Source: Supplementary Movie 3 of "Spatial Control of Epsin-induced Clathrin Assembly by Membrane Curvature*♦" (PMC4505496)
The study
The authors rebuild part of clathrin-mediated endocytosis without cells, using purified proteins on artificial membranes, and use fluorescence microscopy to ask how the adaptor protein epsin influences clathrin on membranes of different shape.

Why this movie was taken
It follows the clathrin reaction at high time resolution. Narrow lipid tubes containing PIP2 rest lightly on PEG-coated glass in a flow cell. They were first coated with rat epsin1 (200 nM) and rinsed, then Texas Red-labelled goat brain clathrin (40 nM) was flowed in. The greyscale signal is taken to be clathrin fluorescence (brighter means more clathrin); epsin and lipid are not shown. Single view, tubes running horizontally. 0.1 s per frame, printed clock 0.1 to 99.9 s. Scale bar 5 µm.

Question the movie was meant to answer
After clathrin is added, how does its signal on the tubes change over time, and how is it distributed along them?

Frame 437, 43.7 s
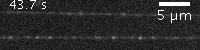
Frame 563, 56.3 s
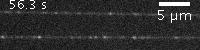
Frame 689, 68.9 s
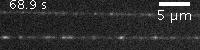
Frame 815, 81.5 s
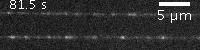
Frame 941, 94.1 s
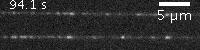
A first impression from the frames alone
Membrane or coat appears to slip past held clathrin assemblies. Seen: between about 57 and 70 s one spot near mid-field stays at the same place and another a few micrometres upstream is also fixed. The bright central spot just downstream moves about 2.5 µm away from the first held spot, and assemblies upstream move about 2-4 µm in the same direction. One moving assembly stops against the upstream held spot, and I see none clearly pass either held spot. Inference: if the moving spots ride on membrane, lipid must flow past the held sites to lengthen the stretch between the held and departing spots. A clathrin patch touching the glass would then act as a sieve that lets lipid through but stops other lattices, which would explain the crowded patch that forms there. The alternative is that clathrin slides relative to stationary membrane.

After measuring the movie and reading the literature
Clathrin clumps shift past flow; some stick
Clumps of the coat protein clathrin shift together along thin membrane tubes as the pump pulses and stops, a few get stuck, and in one other film clathrin piles up on either side of a stuck clump in turn; whether the membrane itself slips past stuck clumps was not recorded.

Two things could not be tested. No movie records lipid, so slip of membrane past held clathrin has no direct test. And arrivals at held sites could not be counted well enough to say how many foci are turned back.

What the first reader saw is mostly there. On the lower tube two foci are fixed from about 52 and 57 s, while foci on both sides shift 3-5 µm the same way and largely come to rest by about 70 s. Both held foci had been moving before they caught. The upper tube reverses in step, and pulses about 13 s apart recur in three movies. The pump is the simplest cause, and the paper calls the early motion flow-induced.

One detail fails. The single focus said to stop against a held spot halts about 1 µm short, with a time course like foci that have nothing in front of them. Blocking is not needed to explain it.

Blocking has better support at one site in Movie 3. Clathrin collects on its right during leftward motion, with the left at baseline; after reversal the right empties and stays low to 190 s and the left builds up from 34 to 90 units. A track counter found no crossings at any of four held sites, but it registered only one arrival, and found crossings at three of five free positions, so this count adds little. Eleven tracks begin inside Movie 3's cleared stretch. They may have assembled there, but leakage of small pieces is not excluded.

Lipid remains open. Four of four foci in Movie 3 move almost equally at different distances, which argues against a membrane stretched from an anchor and would fit a moving membrane, but also fits clathrin dragged through a still one. In the main movie displacements are less uniform. Between the held spots I found no reliable forward flow of dim signal, although one short dim trace moved there. Figure 4A shows unbroken membrane under patchy clathrin, in a still image.

Figure 5 already plots fixed tracks beside drifting ones and a moving focus merging with a fixed one. What is left as new is small: accumulation on alternate sides of one stuck site. Resistance of protein coats on tubes is known for BAR scaffolds. The main movie is by elimination Movie 4, with uncoating proteins and ATP.

A bleached lipid stripe beside a held focus during flow would decide it.

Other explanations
A. Lipid flows through the held site while lattices are sieved out (the reader's preferred view). For: equal displacement of 4 of 4 foci of different brightness in Movie 3. Against: no reservoir is left once tubes are drawn (Methods; the consequence is inference); between the two held spots no reliable forward motion of dim signal (0 px/s at 57-60.5 s; backward match 0.26-0.32 at 62-68 s, below the shuffled 95% level of 0.35), while 4 of 4 other stretches gave about 1.25-2.5 px/s at 57-60.5 s. Weak, because the gap has few features, and one short dim trace there did move from 79 to 83 px at 56-59 s. About 12%.

B. Held spots do not block; everything simply stops when the motion dies out, with local growth making the crowding. For: similar decay times near and far, 11 new tracks in Movie 3's cleared stretch. Against: two-sided accumulation at Movie 3's site. About 15%; it is the better account of the single stop the reader described.

C. Elastic recoil from fixed anchors. For: exponential relaxation, opposite to the preceding flow. Against: displacement in Movie 3 does not grow with distance. About 5% as the main cause.

D. Held spots are clathrin on the glass under the tube. Against: 2 of 2 in the main movie moved before catching. About 3%; open for Movie 3's site, which appears in place.

E. Stage drift or compression artefact. Excluded by fixed and moving spots in one field.

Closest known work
Nearest: PMC4505496 (source, opened in passages and from offset 30000): same assay; states flow-induced motion and merging, and plots fixed and drifting foci. Left as new: two-sided accumulation at one fixed site in Movie 3 and a cleared stretch behind it.

PMC5576516 (opened, passages): BAR-protein scaffolds on tubes are a frictional barrier for lipid. Same: a coat on a tube resisting lipid. Differs: pulled tubes with reservoir and force measured; no clathrin carried by flow.

PMC6102267 (opened, passages): liquid flow drags and accumulates proteins anchored in a supported bilayer. Differs: flat bilayer, no stuck obstacle.

PMC8517973 (opened, passages): shear flow moves vesicles tethered to a fluid bilayer. Differs: flat, no blocking.

PMC3894945 (opened, passages): theory of lipid flowing past immobile proteins in cell membrane.

PMC12778047 and PMC6334941: search results only, not opened.

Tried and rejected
- Counting arrivals and passages by linked tracks: 0 crossings at 4 sites, but arrivals were mostly missed and the positive control found crossings at only 3 of 5 free positions, so the count is not decisive.
- Testing whether dim texture crosses the gap between held spots: not above shuffled control in the gap, too few features to decide.
- Off-tube debris to read fluid direction: picked up only noise, and label in the main movie.
- Tracking the first held focus after 68 s jumped to its neighbour; late positions were read from the kymograph.
- Exponential fits cut at 68 s are unstable (tau 5-11 s); one fit to 79 s gave 16.6 s.
- Elastic stretch as the main cause, rejected on Movie 3's equal displacements; the main movie's displacements are less uniform.
- Scale bar by threshold failed; measured from the frame sheet.

